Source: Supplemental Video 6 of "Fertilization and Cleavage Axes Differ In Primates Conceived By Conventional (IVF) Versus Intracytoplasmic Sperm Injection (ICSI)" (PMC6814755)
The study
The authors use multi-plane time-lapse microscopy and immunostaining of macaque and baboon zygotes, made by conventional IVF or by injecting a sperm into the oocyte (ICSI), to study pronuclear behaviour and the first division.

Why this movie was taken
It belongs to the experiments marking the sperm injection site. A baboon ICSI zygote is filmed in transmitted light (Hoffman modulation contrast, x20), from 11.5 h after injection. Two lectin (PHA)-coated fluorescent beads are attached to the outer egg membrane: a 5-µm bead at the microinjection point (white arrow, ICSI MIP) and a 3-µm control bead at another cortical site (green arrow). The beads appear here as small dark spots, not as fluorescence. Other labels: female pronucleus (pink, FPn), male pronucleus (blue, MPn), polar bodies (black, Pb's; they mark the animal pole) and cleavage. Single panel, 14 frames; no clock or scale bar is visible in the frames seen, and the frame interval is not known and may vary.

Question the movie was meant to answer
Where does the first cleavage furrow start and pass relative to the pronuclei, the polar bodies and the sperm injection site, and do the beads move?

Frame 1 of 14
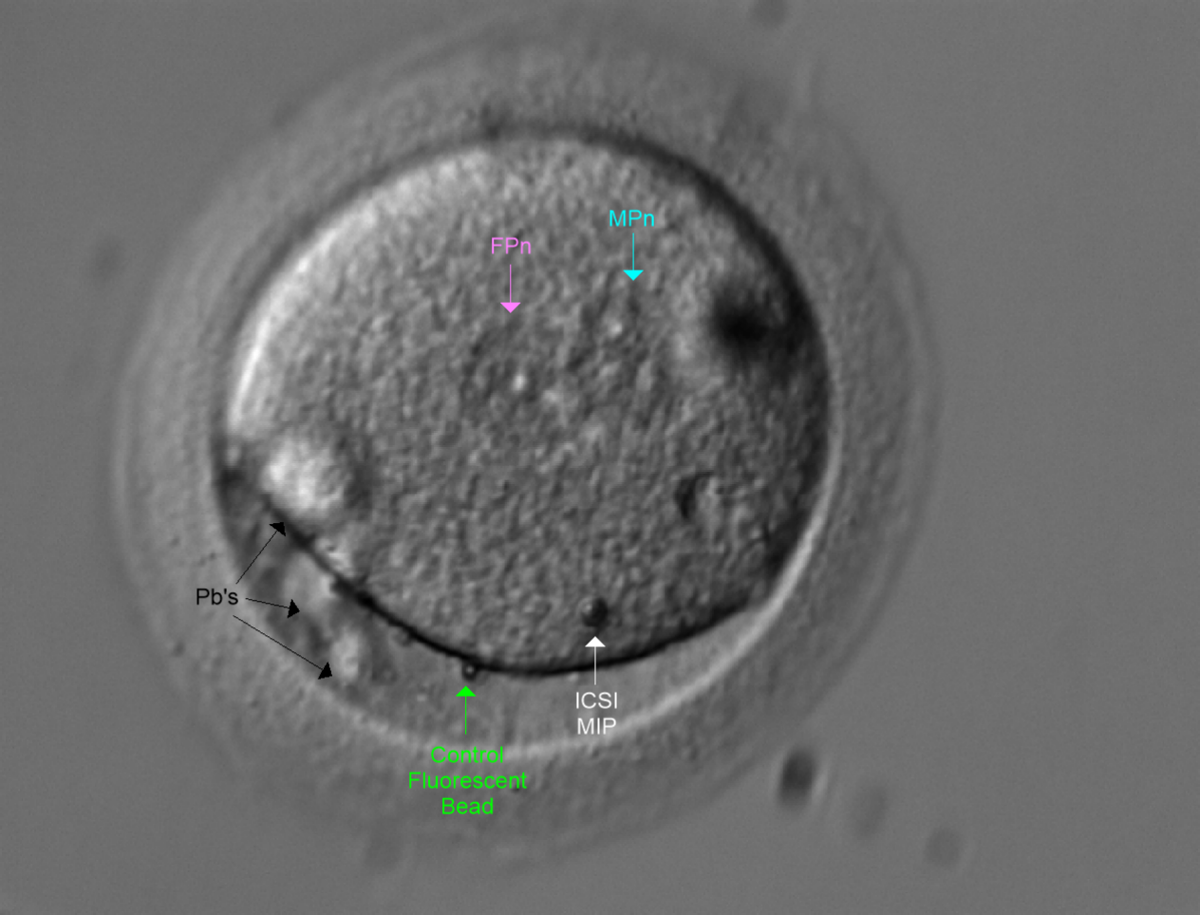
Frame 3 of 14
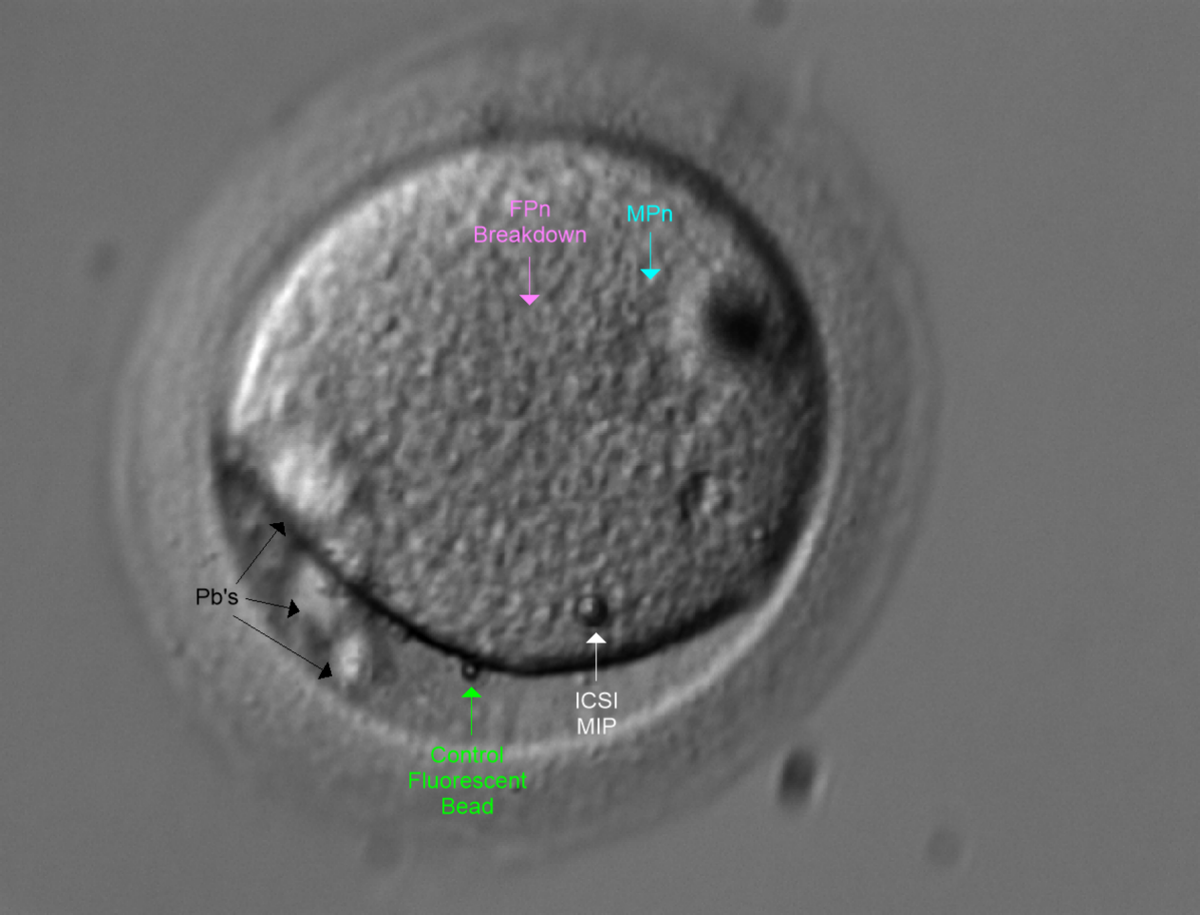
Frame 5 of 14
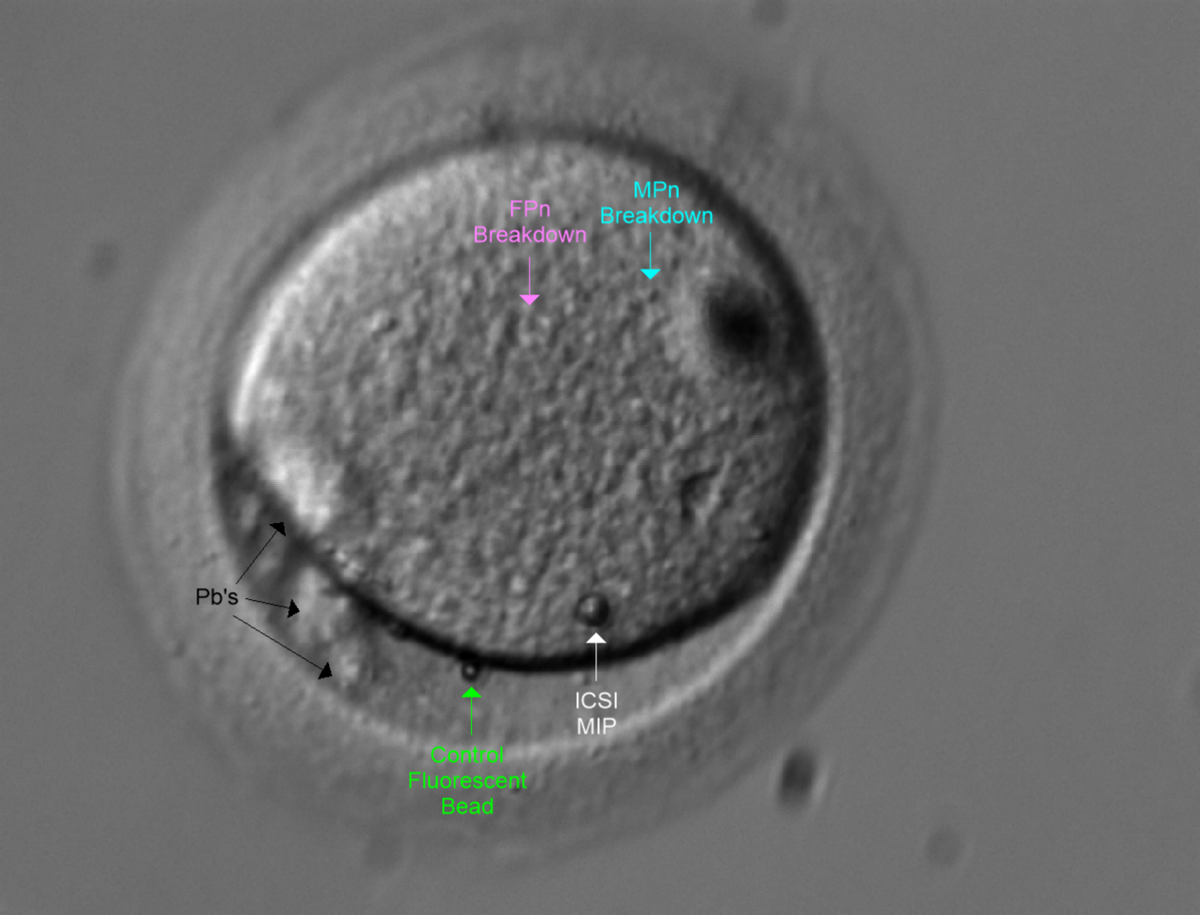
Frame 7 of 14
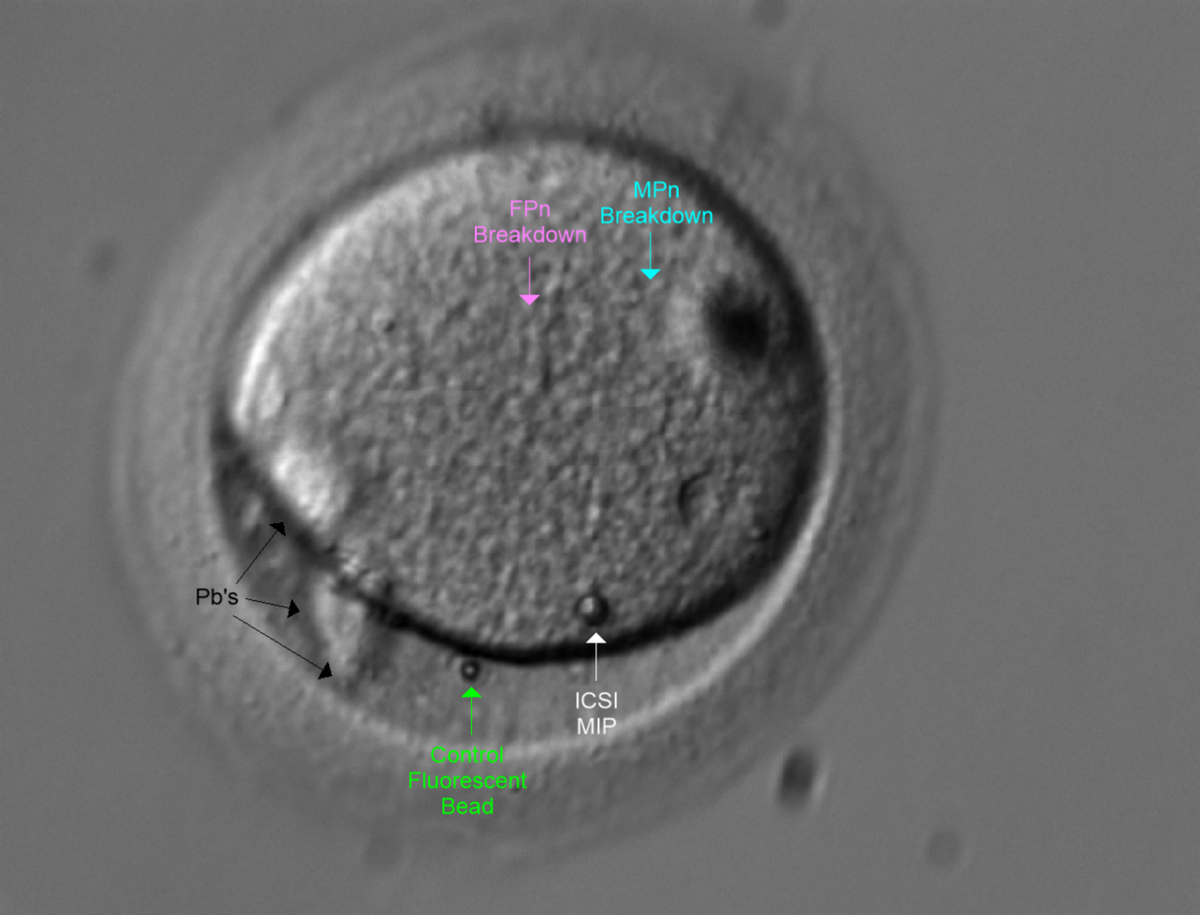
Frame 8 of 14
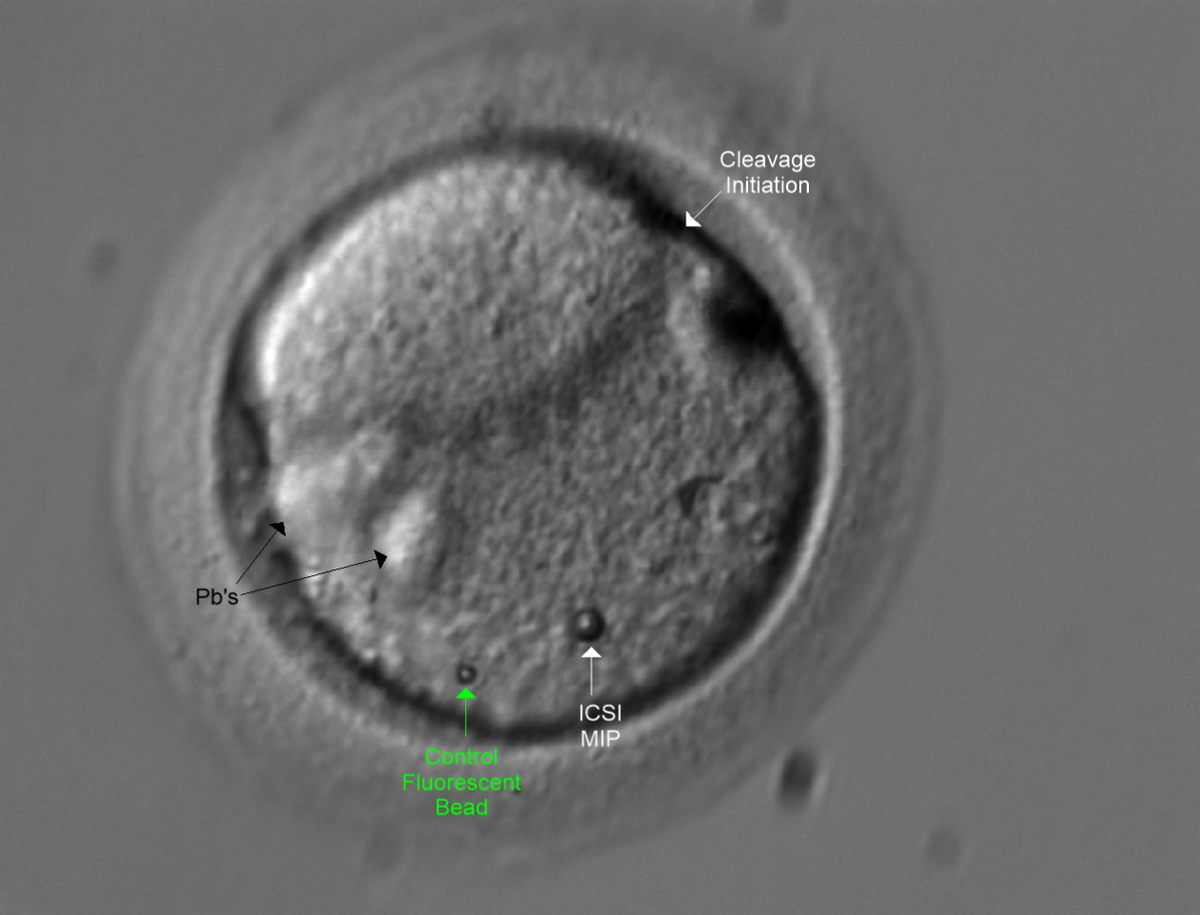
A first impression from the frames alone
The bead widening at frame 9 may be only geometry, while the later narrowing may be real shrinkage of the surface. Seen: the projected bead spacing is steady through frame 8, is about one and a half times larger at frame 9, falls through frames 10-12 and then holds at about its starting value. Inference: at the start the control bead is on the margin and the injection bead overlies the cell. On a roughly spherical egg their true 3D chord would then already be close to the frame 9 spacing, when both beads lie at or near the margin. Rigid turning alone could therefore explain the widening, which my notes partly read as stretch. In frames 12-14 both beads lie well inside the outline and look similarly sharp, so their projected spacing should be closer to the true one. The real distance may therefore have fallen by roughly a third, which would mean surface between them was compacted or folded as it approached the furrow. All values are by-eye estimates from the contact sheets and assume a near-spherical surface.

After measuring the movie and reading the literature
Beads on dividing egg part, then come together
In the one baboon egg that carried two beads, the beads looked about half as far apart again as its first division began and then closed up near the furrow; the closing was probably a real change in separation, but whether the egg surface itself shrank is untested.

The test that would decide this, a depth for each bead, cannot be run: the movie gives one plane per time. What follows concerns one egg and one pair of beads.

The first reader saw the beads stay evenly spaced, part at frame 9 and close up again, and proposed that the parting is only geometry while the closing is real shrinkage of the surface.

The spacing curve is real in 1 of 1 egg with two beads: about 140 px to frame 7, 134 at frame 8, 204 at frame 9, 198 at frame 10, 167 at frame 11 and 133-140 after. The rise is 1.52-fold and the fall to 0.66. Fixed debris spots keep their distance to within 1.2 px. The beads move out of step: the control bead goes 144 and 104 px while the injection-site bead goes 14 and 8; then 33 against 84.

The closing is probably a real fall in separation. Projected spacing is a lower limit at frames 9 and 10, and no smooth same-face shape tested allows more than 163 px at frames 12-14. These models do not cover a bead sinking into the furrow, where the control bead ends, so this is not proof.

The parting is probably not geometry alone, but that is weaker. At frame 8 both beads lie inside the outline and whole-egg fits give 136-163 px; yet a smaller sphere permits 242, and an extreme whole-egg fit 222. The modelled angles between beads also overlap across frames, so rigid turning is not excluded by angle. The main argument against it is that both beads stay distinct although it requires roughly 21-26 um of hidden depth at frame 8 and again at frames 12-14, and focus was not calibrated.

Whether surface was compacted is untested. Before frame 8 the control bead sits outside a flattened margin and hardly moves when the cell expands past it, and the authors report detachment and reattachment. Slip and shear remain open. Video 7 repeats travel toward the polar body and furrow in its single egg bead, 1 of 1, but cannot test spacing.

The source paper already gives much of this: the Fig. 4 legend describes independent bead paths and attributes travel to membrane flow. Spacing is not plotted in Figs 3 or 4 or Table 3. Expansion and compression of cleaving surfaces are classical in sea urchin eggs and mapped in C. elegans (PMC6063732). What is left is one primate spacing curve, suggestive and modest.

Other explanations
1. Rigid turning with constant separation (first reader's explanation of the widening). For: at f1-7 the control bead is at the margin and the other overlies the cell; a depth difference of 149 px suffices; at f8 small-sphere settings allow it; angle ranges overlap. Against: whole-egg fit at f8; all same-face fits at f12-14; focus of both beads. About 30% for the widening alone, 15% for the whole sequence.
2. Bead slip or detachment/re-attachment. For: at f3-7 the control bead sits outside a dark margin, with a gap by f7, and moves only 6 px when the cell expands past it at f8; the paper reports detachments and reattachments and the Video 7 legend describes one. Against: ordered furrow-directed paths from f9. About 35% that it contributes materially. Pre-f8 spacing is not a safe surface distance.
3. Control bead sinks into the furrow recess at f12-14, hiding depth. For: it ends at the furrow among fragments. Against: its ring stays distinct. About 15-20%.
4. Reshaping or shear with little area change. One pair cannot exclude it; modelled arc about 229 px at f9 and 148 at f14 (inference) argues that curvature alone is not enough.
5. Drift, zoom, splice: rejected.
6. Beads on opposite faces: unlikely, both are distinct in one frame; not measured.

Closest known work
Nearest opened: PMC6063732. It maps C. elegans first division, with cortex expanding at the poles and compressed into the ring, and reviews Dan and colleagues and Swann & Mitchison, who measured distances between particles on cleaving sea urchin eggs and found a wave of expansion passing from poles to beside the furrow, as well as latex spheres moving to the division plane of cultured cells. Same: surface markers move furrow-ward with expansion and compression. Differs: here 1 primate egg, unequal cleavage, one pair, no depth. It says (2018) that expansion/compression had not been mapped in vertebrate cells. Left as new: only the spacing curve for this egg.
PMC8713988 (opened): mouse zygote, polar-body base moves with near-surface material; vortices. No bead pairs in the passages read.
PMC12849310 (opened): Dictyostelium; surface beads do not follow cortical flow, a caution.
PMC11741683 (opened): notes that mouse eggs can roll in the zona, a rigid-turning lead.
PMC5117871 (abstract only): flow and compression align actin in C. elegans.
Bauer et al. 2008, cited in PMC8713988: not found, not read.

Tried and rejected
Bead focus profiles as a depth gauge: no calibration, qualitative only. Automatic ring fits: inner-ring locking, kept only as a check. Angle-based rigid-turning test: inconclusive, ranges overlap. Blastomere sphere at f9: does not fit (92% of settings). Video 7 for spacing: one egg bead. Video 5: no beads. Fig. 4 other-plane panels as depth data: offsets not given. Drift/zoom: none.

